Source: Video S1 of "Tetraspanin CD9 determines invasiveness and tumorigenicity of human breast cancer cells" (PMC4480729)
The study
The authors culture human breast cancer cell lines with bone marrow-derived multipotent mesenchymal stromal cells (MSCs) from healthy donors, film their contacts, and test what the membrane protein CD9 does in them.

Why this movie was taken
It shows MDA-MB-231 (MDA) cancer cells with MSCs; in S1 the MDA cells are not CD9-depleted. MDA cells carry DsRed (red) and MSCs carry GFP (green); orange or yellow means both channels give signal at that spot. Cells were plated 1:1 and incubated overnight before filming. Live TIRF microscopy (488 and 561 nm lasers, 60X objective) shows only about the lowest 100-150 nm of the cells, next to the coverslip. Single panel, 25 frames over 12 h; no clock is printed. Scale bar 25 µm.

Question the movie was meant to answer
How do the cancer cells and the stromal cells behave towards each other over time when cultured together?

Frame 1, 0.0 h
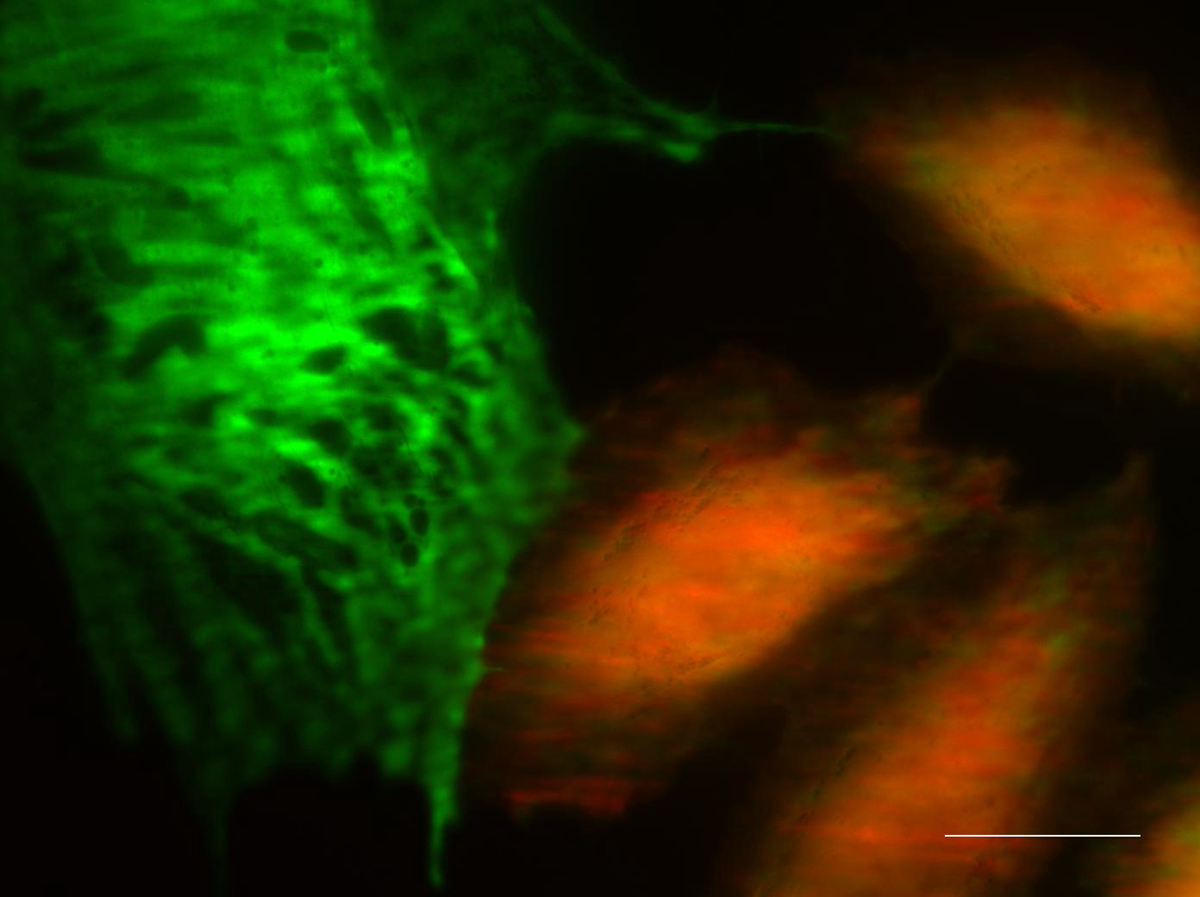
Two human cell types share the coverslip: large contractile stromal cells (MSCs, GFP) and MDA-MB-231 breast cancer cells (DsRed), a motile, mesenchymal-like line. Both crawl by pushing out actin-rich protrusions, gripping the substrate through integrins and retracting the rear. Tetraspanins such as CD9 organise integrins and other adhesion proteins in the membrane, so CD9 could influence how these cells touch and hold on. The movie asks whether they ignore, avoid or engage each other. It is almost certainly S2, with CD9-depleted cancer cells, because the paper's other three films match S1, S3 and S4; nothing in the image itself reports CD9.

After overnight co-culture, contact already exists. The broadly spread MSC abuts the central cancer cell along its flank, with no clear gap, although touching edges do not prove a junction. The MSC also extends a thin process to the tip of the upper cancer cell, and its tapered lower points are probably adhesive tails or retraction fibres. Dark gaps in its GFP probably mark vesicles or places where its cytoplasm lifts off the glass. The central cancer cell spreads a thin, ragged margin, and a faint strand appears to link it to the upper one.

All the cancer cells also give GFP-channel signal, including those not visibly touching the MSC, so spectral overlap is likelier than transferred GFP.

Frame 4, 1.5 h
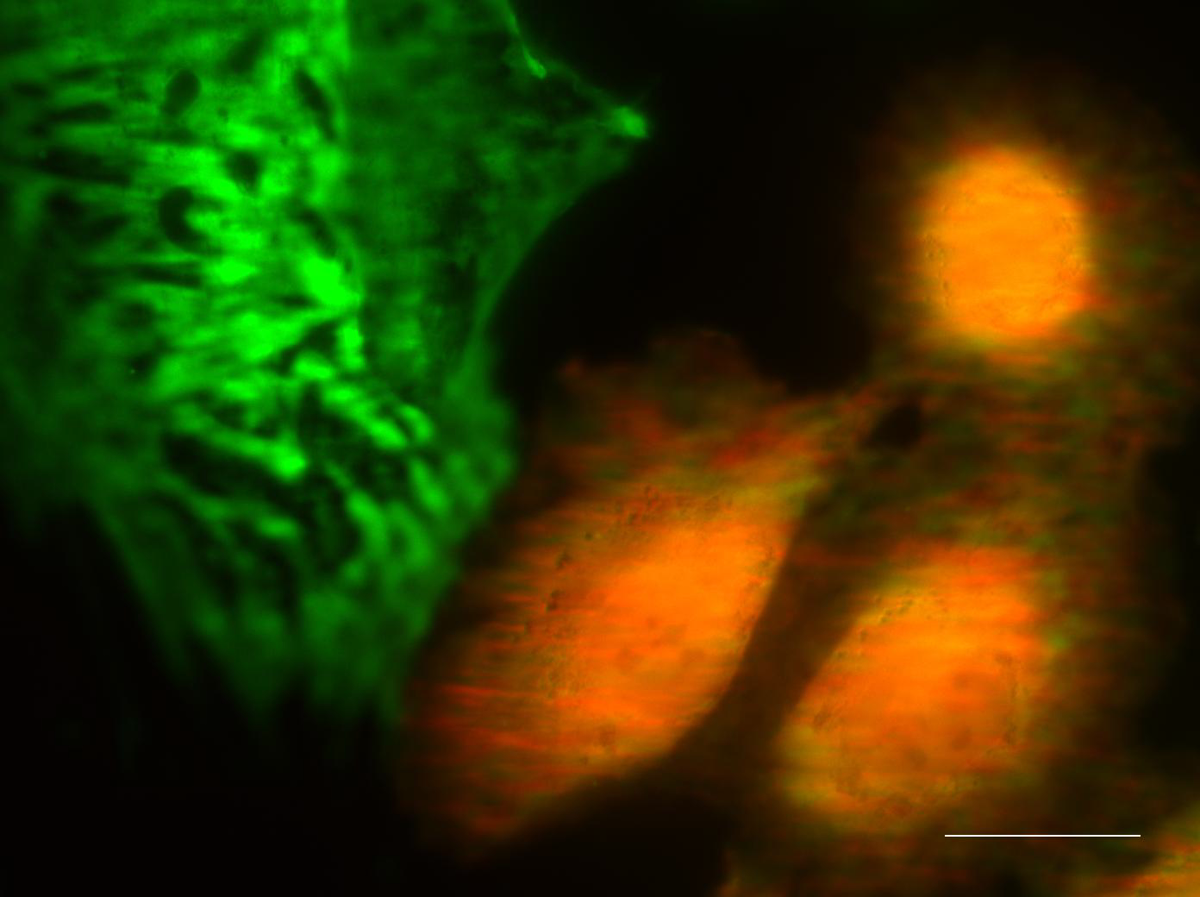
The cancer cells join up with one another while the MSC pulls its outlying processes in. The lower cancer cell advances its thin margin toward the upper one; by 1.0 h the two margins meet, and the hole left between the three cancer cells shrinks by 1.5 h. This is probably lamellipodial spreading, though overlapping margins do not prove junctions.

The upper cancer cell draws its elongated body into a compact mound within the first half hour but later keeps a wide, thin skirt on the glass, so shape change during migration fits at least as well as preparation for mitosis.

The MSC's link to this cell thins, then is lost by about 1 h, leaving a blunt, concentrated tip behind a concave edge, as expected of actomyosin tension. Its lower points also withdraw, supporting their reading as adhesive tails. Its flank retreats several micrometres, yet the central cancer cell moves with it and stays apposed: following, adhesion or simple filling of free space could explain this.

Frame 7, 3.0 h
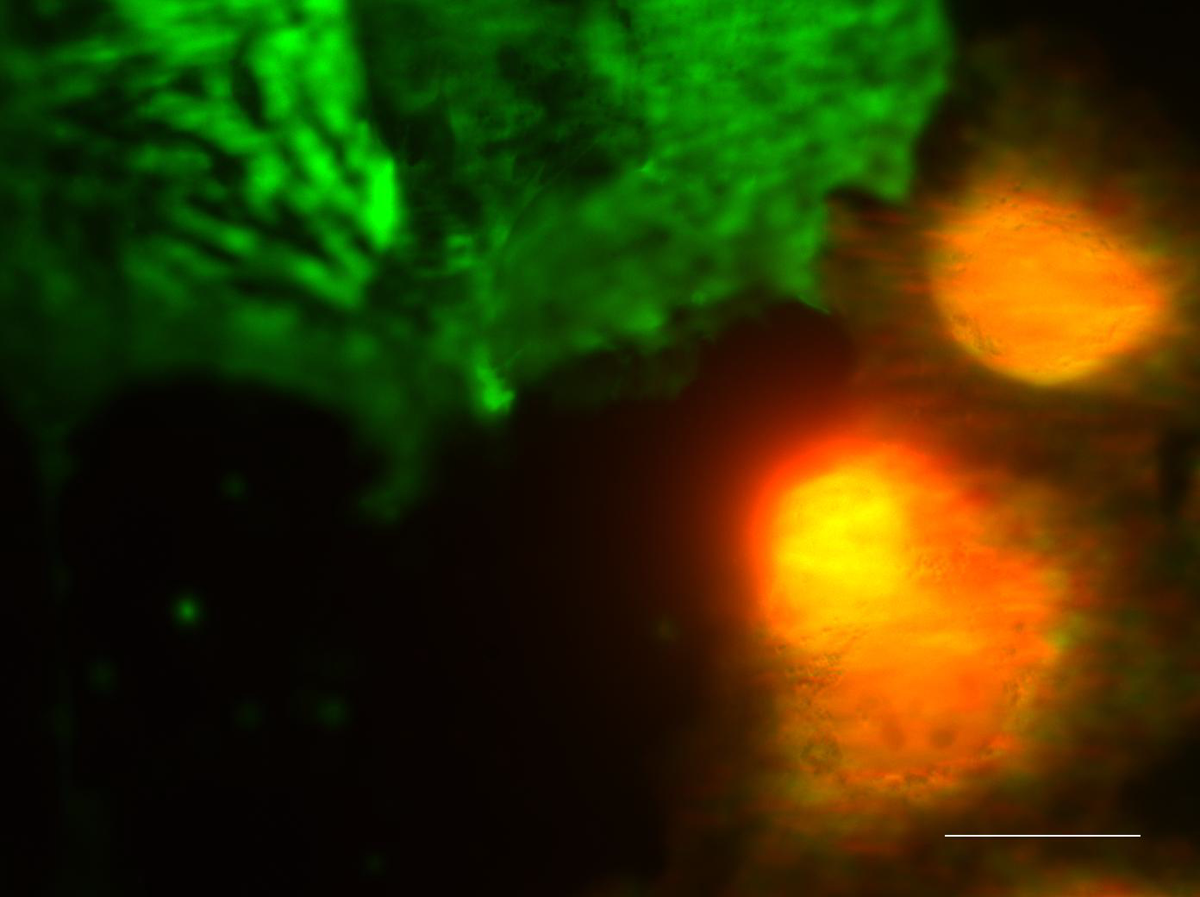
The central cancer cell lets go of the glass and rounds up, ending its contact with the MSC. At 2.0 h it is still spread along the MSC flank; by 2.5 h it is a compact ball with one thin strand, probably a retraction fibre, toward its cancer-cell neighbours. The glow around it suggests a tall cell lit beyond the TIRF layer, not more DsRed. Mitotic rounding would fit this speed, but interphase cells that lose adhesion round up in much the same way (PMC10165398), early death is possible too, and no division is visible. By 3.0 h it lies against, perhaps partly over, the lower cancer cell.

The MSC's lower flank also withdraws, leaving GFP spots in its former footprint, the brightest about 2 µm wide; they may be membrane remnants. Which cell released first is unresolved, but the earlier apposition was not a lasting attachment.

Meanwhile a GFP-positive arm, from this MSC or a second one, appears by 2.0 h and fills out into a broad lamella. It already meets the upper cancer cell's skirt by 2.5 h, in the same half hour that the central cell lets go, and overlaps or abuts more of it by 3.0 h. Stromal contact is thus lost at one cancer cell and made at another almost together.

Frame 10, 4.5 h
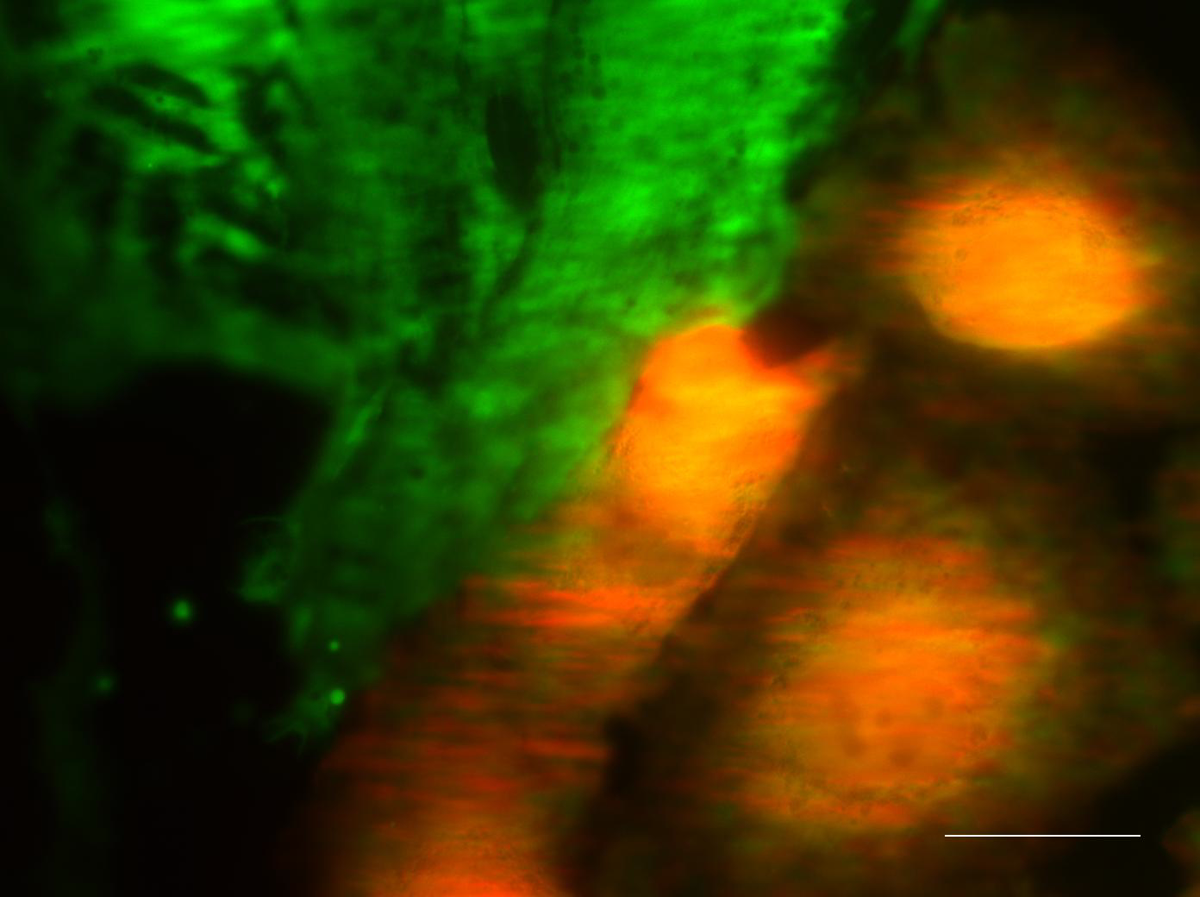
The central cancer cell grips the glass again and re-engages the MSC. At 3.5 h its round outline becomes angular, and the corner of the MSC's advancing edge touches it; by 4.0 h it has spread along the MSC flank, where it stays at 4.5 h. Re-spreading makes death unlikely. By 4.5 h a thinner DsRed area with a dimmer oval, probably a nucleus, lies end to end with the brighter body, so two cells may now be there. That would fit completed mitosis, but no cleavage is seen, and temporary detachment beside an incoming cell remains possible.

Both partners close the gap. The MSC pushes its lamella roughly 35-40 µm along the cancer cells, mostly by 4.0 h, while its flank beside the upper cancer cell draws back, as if its protrusion were being redirected. The thickened edge at 3.5 h is probably an actin ruffle, and the round voids behind it may be macropinosomes.

Another DsRed cell, probably from outside the field, reaches the MSC tip by 4.0 h and fills the space up to the central cell by 4.5 h. Mixed signal along the border could be thin overlapping margins; it does not show fusion. Contact is thus reversible and renewed.

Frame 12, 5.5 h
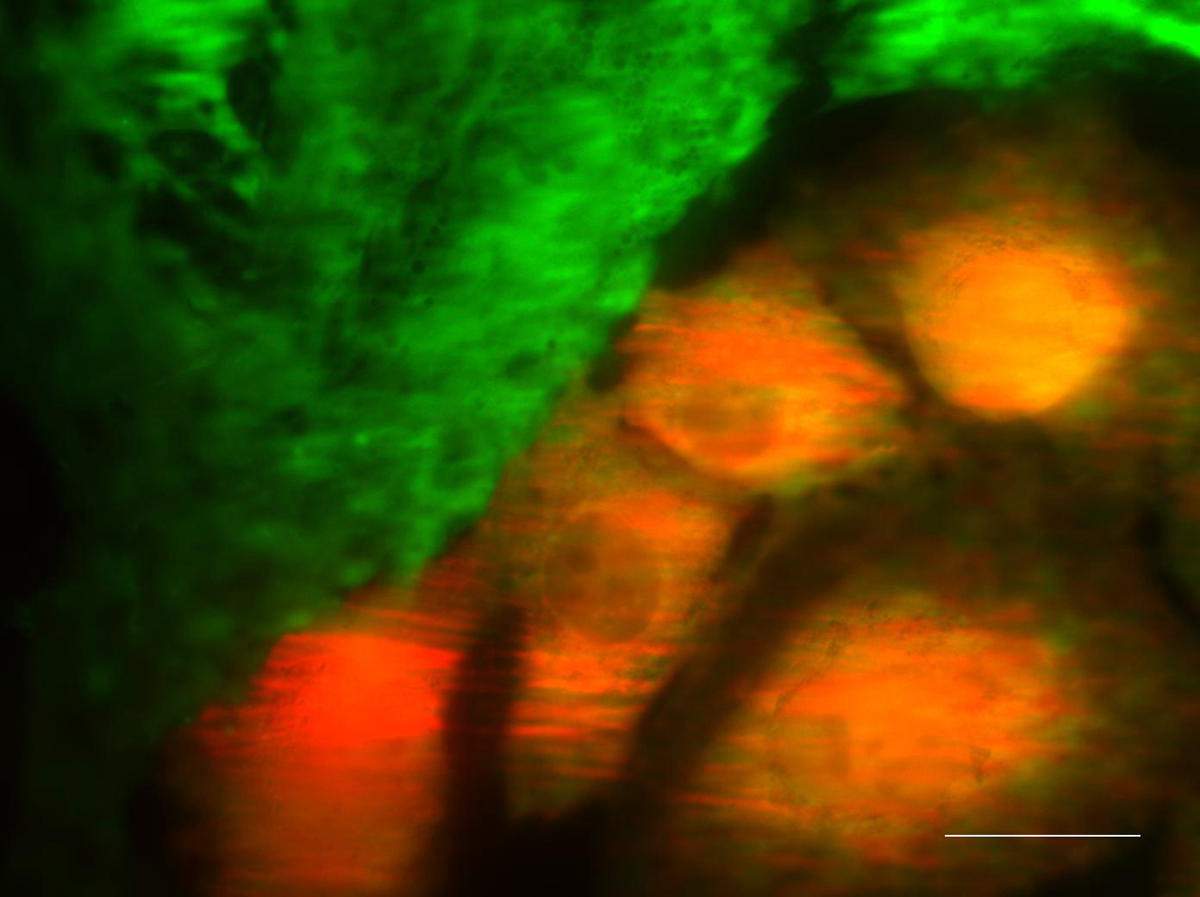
The cancer cells sort into distinct neighbours while the MSC swings its protrusion around them. By 5.0 h a sharp border divides the spread area beside the MSC into two cancer cells, each with a dimmer oval that is probably its nucleus, which makes the pair unmistakable. Their marker balance is similar, as daughters' would be, but the unrelated lower cancer cell has much the same balance, so this does not prove kinship. With no cleavage seen, the second cell could equally be an immigrant.

The upper of the two then turns toward the upper cancer cell, and by 5.5 h has given up most of its MSC contact. The lower one keeps it. The redder newcomer crawls in quickly by 5.0 h and stays at the MSC's front, but a gap then opens between it and its cancer-cell neighbour.

The MSC fills the empty glass on its far side and retracts beside the upper cancer cell, while GFP-positive cytoplasm, possibly a second MSC's, arches around that cell. Stromal contact therefore shifts between partners rather than locking, with no clear mutual avoidance.

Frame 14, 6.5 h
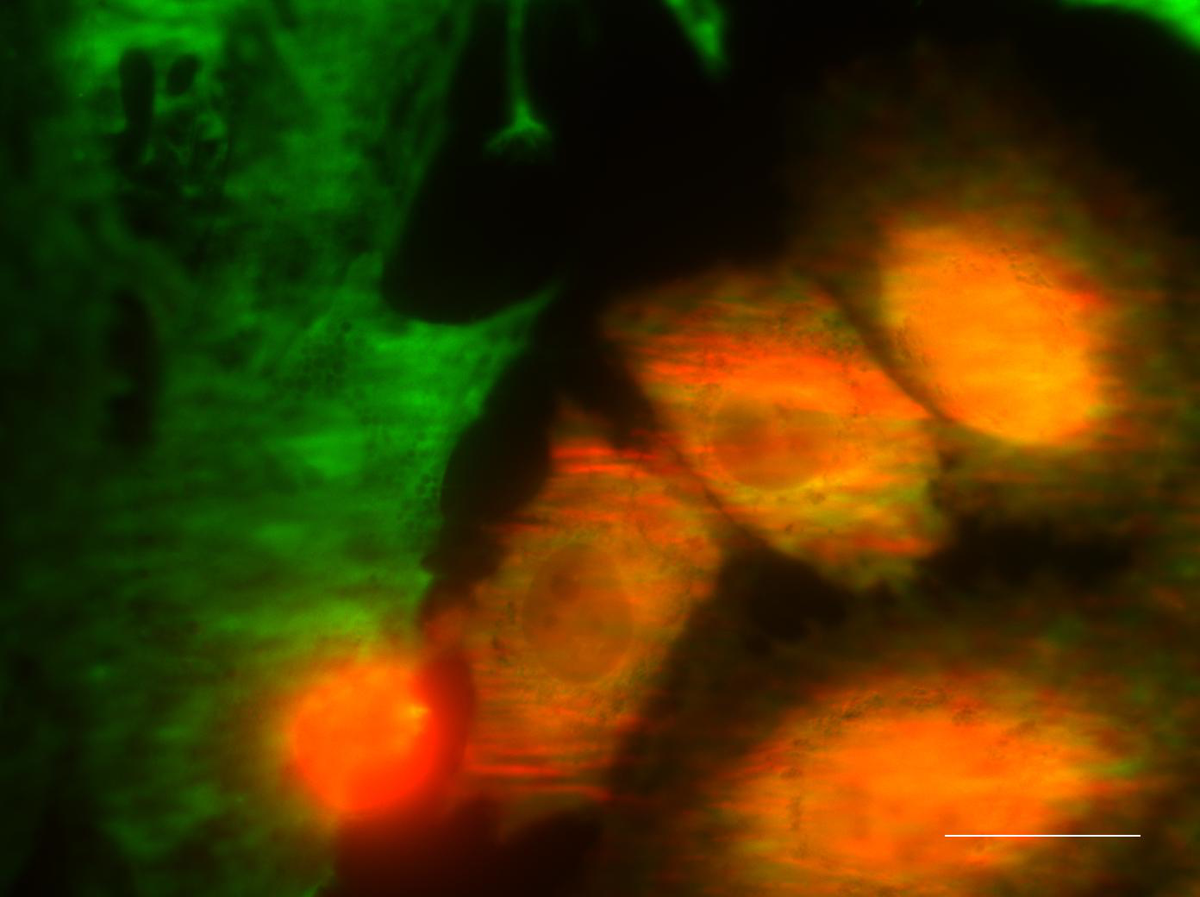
The MSC withdraws most of its cancer-facing side, ending nearly all contact with both central cancer cells, yet pushes forward under a third. At 6.0 h its upper edge has frayed to ragged points on thin strands, while its flank still touches them. By 6.5 h that edge has collapsed by up to about 40 µm, leaving concave margins and a thin strand ending in a fan-shaped foot. Actomyosin pulling between the last adhesions probably makes these shapes. The retreat is greatest beside open glass, so ordinary tail retraction fits as well as repulsion by the cancer cells. Unlike at 1.5 h, they do not follow, which argues against a firm attachment.

The redder cell narrows to a tail by 6.0 h, then rounds into a ball by 6.5 h. As it lifts off, MSC cytoplasm spreads roughly 25 µm into the glass it gave up, so the ball now lies largely over the MSC margin. Rounding thus opens space that the stromal cell takes within half an hour. Mitotic rounding, detachment and early death all remain possible.

The central cells stay spread, nuclei visible, but gaps open between them and above the lower cancer cell: cancer-cell contacts loosen too.

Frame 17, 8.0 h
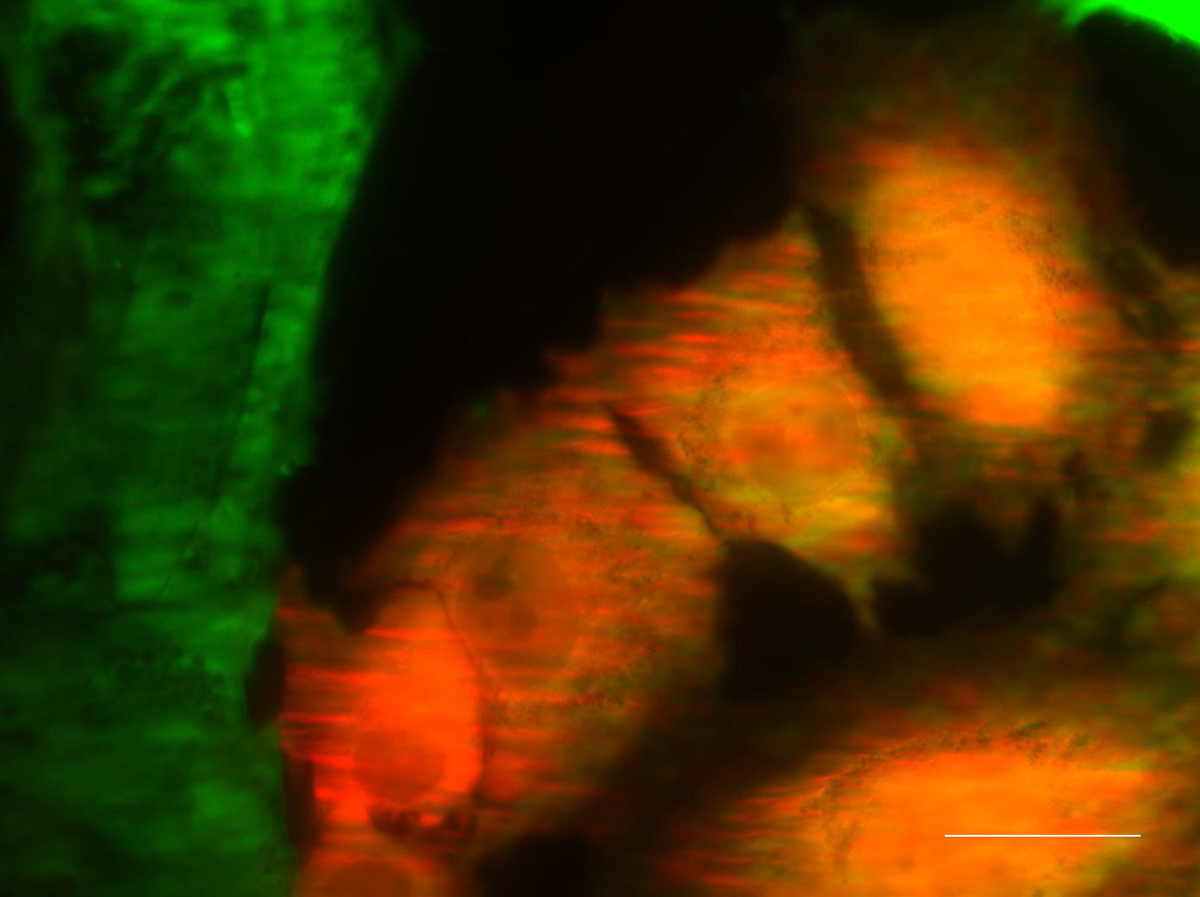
The redder cancer cell has probably divided at the MSC's edge. The ball seen at 6.5 h becomes by 7.0 h an elongated mass about twice as long as wide, one end over the MSC and the other beside it. The sharp line across it continues the MSC margin, so it marks overlap with the stromal cell and not a cleavage plane. By 7.5 h the mass flattens into two parts, and by 8.0 h two cells, each with a dimmer oval that is probably its nucleus, are partly separated by a cleft. No clear furrow was caught, so a second cell crawling in remains possible, but death is now unlikely. A similar division could explain the central cell's earlier rounding and later pair.

The MSC meanwhile loses its fan-footed strand and pulls its upper edge back roughly 20-30 µm by 7.0 h into a smooth, taut margin, probably under actomyosin tension; that edge then nearly stops. Lower down it gives back about 10 µm between 7.0 and 7.5 h as the presumed daughters re-spread against it, though gaps open between them by 8.0 h. The lower central cell also advances into the vacated glass, touches the MSC margin at one corner at 7.0 h and rejoins its cancer-cell neighbour, leaving a slit: the earlier failure to follow was only temporary. Space-filling explains this as well as attraction.

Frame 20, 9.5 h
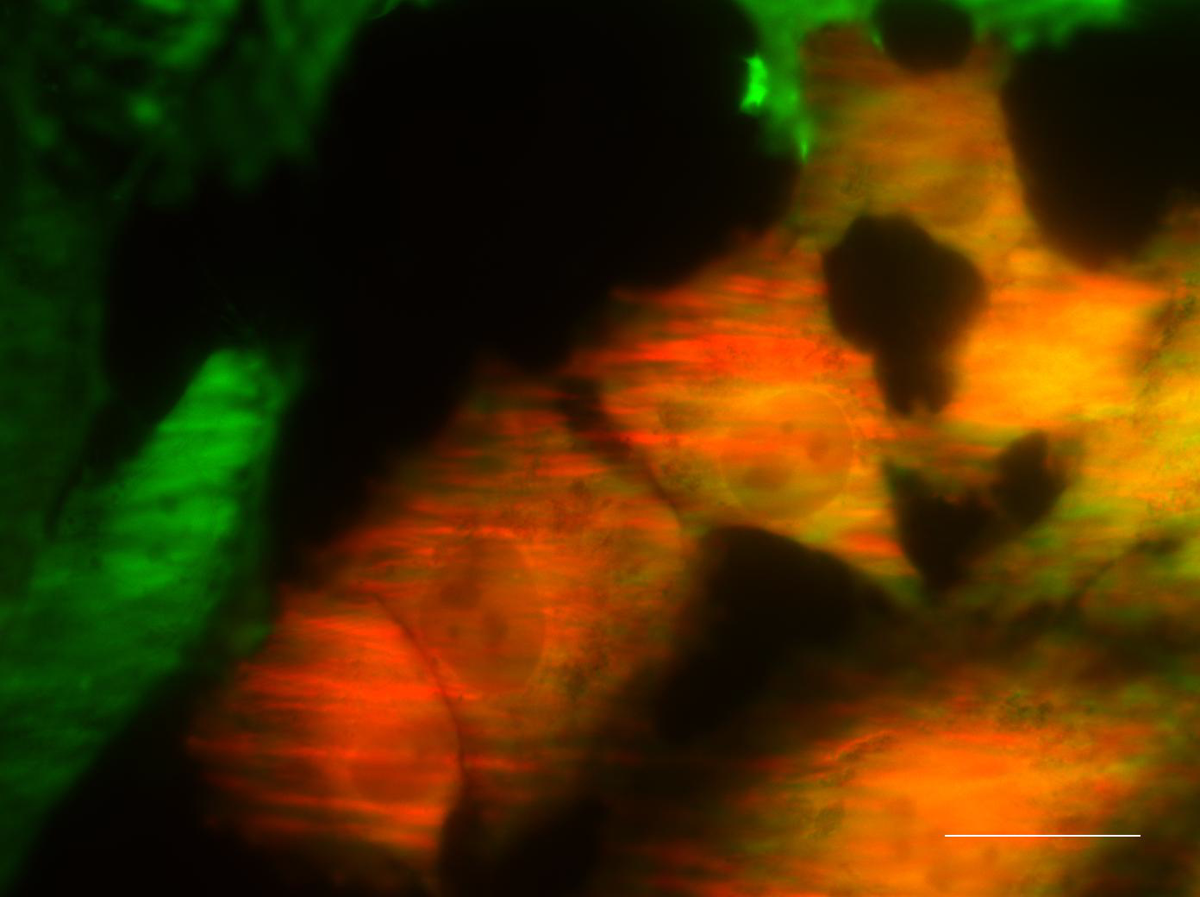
The upper cancer cell divides, and this time the intermediate stage is visible. It rounds up by 8.5 h, its neighbours keeping their spread margins, then shows two lobes joined by a waist at 9.0 h, as expected when an actomyosin ring drives cytokinesis. By 9.5 h two cells have flattened onto the glass, so re-spreading takes about half an hour. This makes division a stronger explanation for the two earlier rounding episodes too.

One daughter rejoins the cancer-cell neighbours, while the other reaches a GFP-positive lobe, probably from a second MSC, that advances from 9.0 h. Both sides thus help make the new contact.

The first MSC narrows to a taut band, which splits from a dimmer GFP-positive area and loses its upper connection by 9.5 h, leaving a blunt, recoiled tip. Two overlapping MSCs could also look like this. Of the redder cell's presumed daughters, the lower one slips out of view by 9.0 h. The remaining redder cancer cell narrows to a small MSC contact at 8.5 h, then spreads about 10 µm into the vacated space and still touches the band, so it follows rather than avoids the MSC, though free space alone could explain it.

